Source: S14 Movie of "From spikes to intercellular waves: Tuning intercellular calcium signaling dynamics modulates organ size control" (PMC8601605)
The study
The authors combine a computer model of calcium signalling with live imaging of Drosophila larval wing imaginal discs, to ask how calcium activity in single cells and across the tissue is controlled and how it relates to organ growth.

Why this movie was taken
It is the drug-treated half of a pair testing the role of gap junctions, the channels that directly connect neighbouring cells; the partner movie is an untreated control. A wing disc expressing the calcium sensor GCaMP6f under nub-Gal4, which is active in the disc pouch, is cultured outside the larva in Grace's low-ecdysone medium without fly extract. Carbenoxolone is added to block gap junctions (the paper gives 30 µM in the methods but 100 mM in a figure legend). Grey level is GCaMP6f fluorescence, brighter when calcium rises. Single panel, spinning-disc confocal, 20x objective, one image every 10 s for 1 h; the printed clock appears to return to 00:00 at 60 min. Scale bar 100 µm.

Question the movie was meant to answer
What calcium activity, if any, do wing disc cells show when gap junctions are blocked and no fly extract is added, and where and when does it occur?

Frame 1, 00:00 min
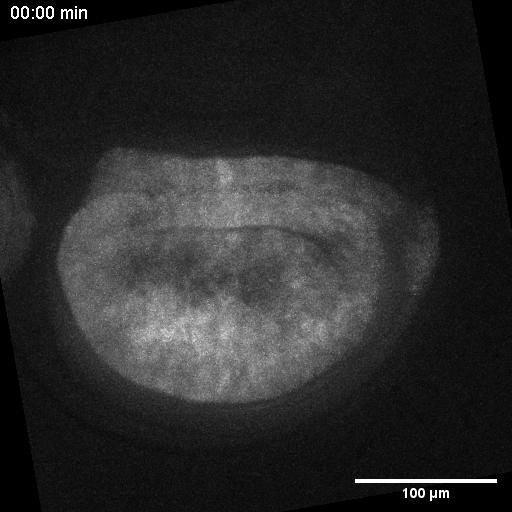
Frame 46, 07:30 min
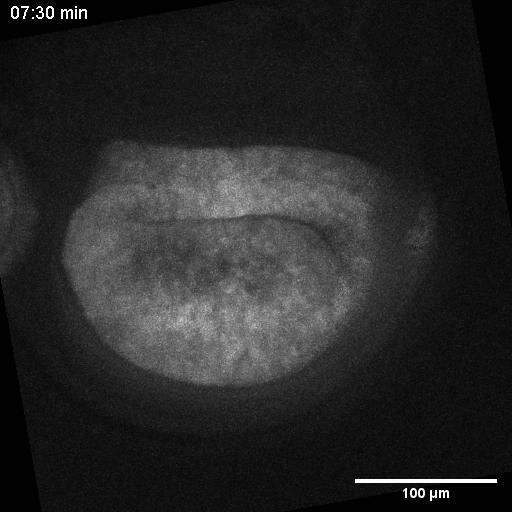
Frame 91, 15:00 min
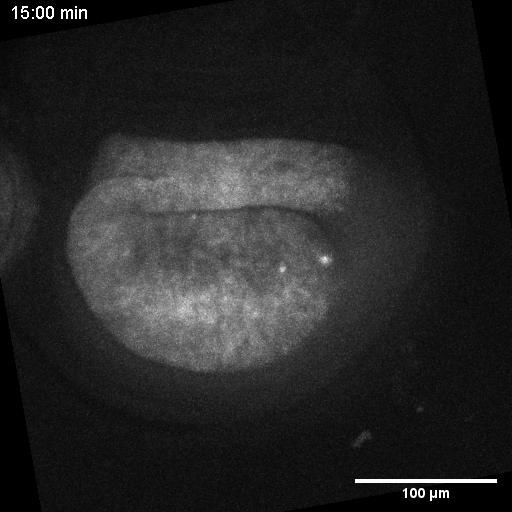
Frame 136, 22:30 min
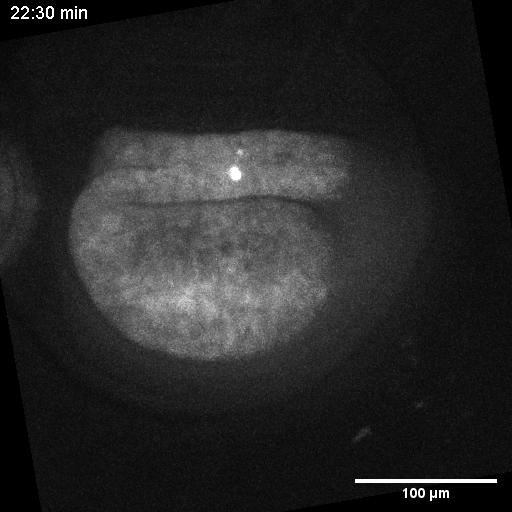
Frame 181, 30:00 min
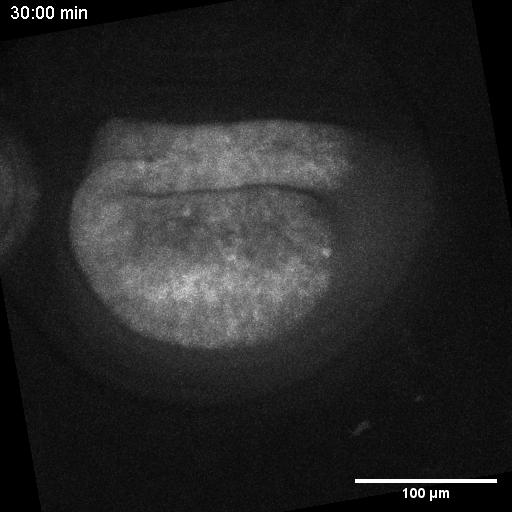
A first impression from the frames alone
Gap-junction block goes with many more single-cell spikes than in the untreated partner, in medium without extract. Sparkles start within the first minute and total well over a hundred in the hour, by the counts in the notes, against about four to nine in the untreated partner. Neither disc shows a wave. The background leads one to expect less spread, not more firing. Inference: coupled neighbours may drain IP3 and calcium from a cell near threshold, so uncoupling frees single cells to fire. Alternatives are an off-target effect of carbenoxolone on calcium stores or receptors, drug stress, or disc-to-disc variation.

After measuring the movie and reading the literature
Blocked cell channels, many more single-cell calcium sparks
One fly wing disc given a drug meant to block the channels between cells showed about 180 brief, mostly single-cell calcium sparks in an hour against 2 in one untreated partner, a result the paper already reports and which matches earlier work that removed the channel protein genetically.

The tests that would show cause come first, because they are missing: no vehicle or inactive-analogue disc, no second drug disc, no dye transfer and no drug on Inx2-deficient tissue. None can be run from these movies. What follows is one treated disc against one partner.

Within that limit the first reader is right about the pixels. The carbenoxolone disc sparkles across the pouch while the partner is almost silent. With both movies registered and one detector, I count 184 inner-pouch events in the hour at a 40% rise against 2, and 82 against 2 at 60%. Sign-inverted movies give none at either cut, and injected weak flashes are recovered equally well in both. Most events are cell-sized; no frame has more than 0.7% of the inner pouch active. A few weak or rim events look unconvincing, and only 49 of 184 last beyond one frame, so the count is approximate but the contrast is not in doubt.

The best explanation is that coupled neighbours drain messenger from a cell close to firing, so closing the channels frees single cells. This is inference. It gains weight because knocking down or deleting Inx2 gave similar random sparkles in wing discs (PMC4980486). Those authors saw sparkles in vivo only after mechanical stress and attributed them to injury and culture, so stress unmasked by uncoupling is the strongest rival.

Variation between discs is also open. The paper calls its control inactive, yet its Fig 4C plots about 2-30 spikes per hour in unstimulated discs in the same medium. By my counter the RyR-RNAi control gave 36 and the drug-free spike movie 356, under a different clock and medium. The treated disc is above the Fig 4C range at the 40% and 60% cuts but not at 100%, where it has 19 events. The dose conflict and unclear control genotype limit the comparison further.

The central claim is not new. Fig 3B-C'' shows this pair, arrows the spikes, and its title states the conclusion; the text cites S13 and S14 and offers residence time and threshold of IP3 and calcium as the mechanism.

What I add is a count and one detail not found in the paper: weaker sparks fall from 53 and 58 to 12 per ten minutes, without loss of detection sensitivity. The strongest sparks do not fall, and the early period overlaps a brightness shift, so I give little weight to a fading dissection stimulus. The finding is real, already published, and of low added interest.

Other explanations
1. Culture or dissection stress drives the firing and uncoupling only keeps it local or unmasks it. For: in vivo sparkles needed stress; weak and medium events decline over the hour. Against: S13 was cultured too and was nearly silent; the largest events do not decline. About 20%; compatible with the lead explanation.
2. Disc-to-disc variation. For: Fig 4C plots about 2-30 spikes per hour in unstimulated discs in the same basal medium (read by eye), contradicting 'no Ca2+ activity' in Fig 3B; S15 gave 36 and S1 356 by my counter. Against: S14's 184 (or 82 at >=0.6), about 6.4 (or 2.9) x10^-3 per um2 per h, is above the roughly 1.7x10^-3 maximum of Fig 4D. That comparison is loose: the detection methods differ, and with the >=1.0 cut S14's 19 would fall inside the Fig 4C range. About 12%.
3. Carbenoxolone off target or toxic. For: documented actions on IP3 release, mitochondria and calcium channels (a check abstract). Against: those reports are mainly of inhibited calcium signals, and genetic loss of Inx2 gives sparkles. About 8% as sole cause; a contribution is not excluded.
4. Detector, gain or noise artefact: rejected as the main cause by inverted movies, injected spots and inspection, though a minority of weak events may be noise.

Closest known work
PMC4980486 (opened, passages), the nearest: Inx2 RNAi and inx2 mutant clones in wing discs give random single-cell or small-group calcium sparkles and no long waves. Same tissue, same channel, same kind of phenotype; differs in being genetic, in another medium, and in its authors tying sparkles to injury and culture. What is left as new is only a count and a time course in one disc.
PMC5317010 (opened, passages): 100 uM carbenoxolone stops fly-extract waves in discs immediately, with a PBS trace in Fig 3D' (legend read, figure not seen); passages read mention no increase in single-cell spikes.
PMC9328419 (passage and abstract): carbenoxolone inhibits IP3-mediated calcium signals and depolarises mitochondria in endothelium; opposite direction, an off-target caution.
PMC10342047 (opened, passages): CBX reduces ATP-evoked calcium responses in Deiters' cells; inhibition of IP3 signalling could not be excluded.

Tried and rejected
Duplicate frames: none found. Drift: about 60 px upward, registered out. Low control count from poor sensitivity: rejected by injection. Control rim events at frames 25-26: set aside as probable focus or position shift. Falling spike rate from bleaching or late defocus: not supported, but not an across-the-board decline, since events >=1.0 stay flat. S1 as a rate comparison: dropped because its clock and conditions differ.

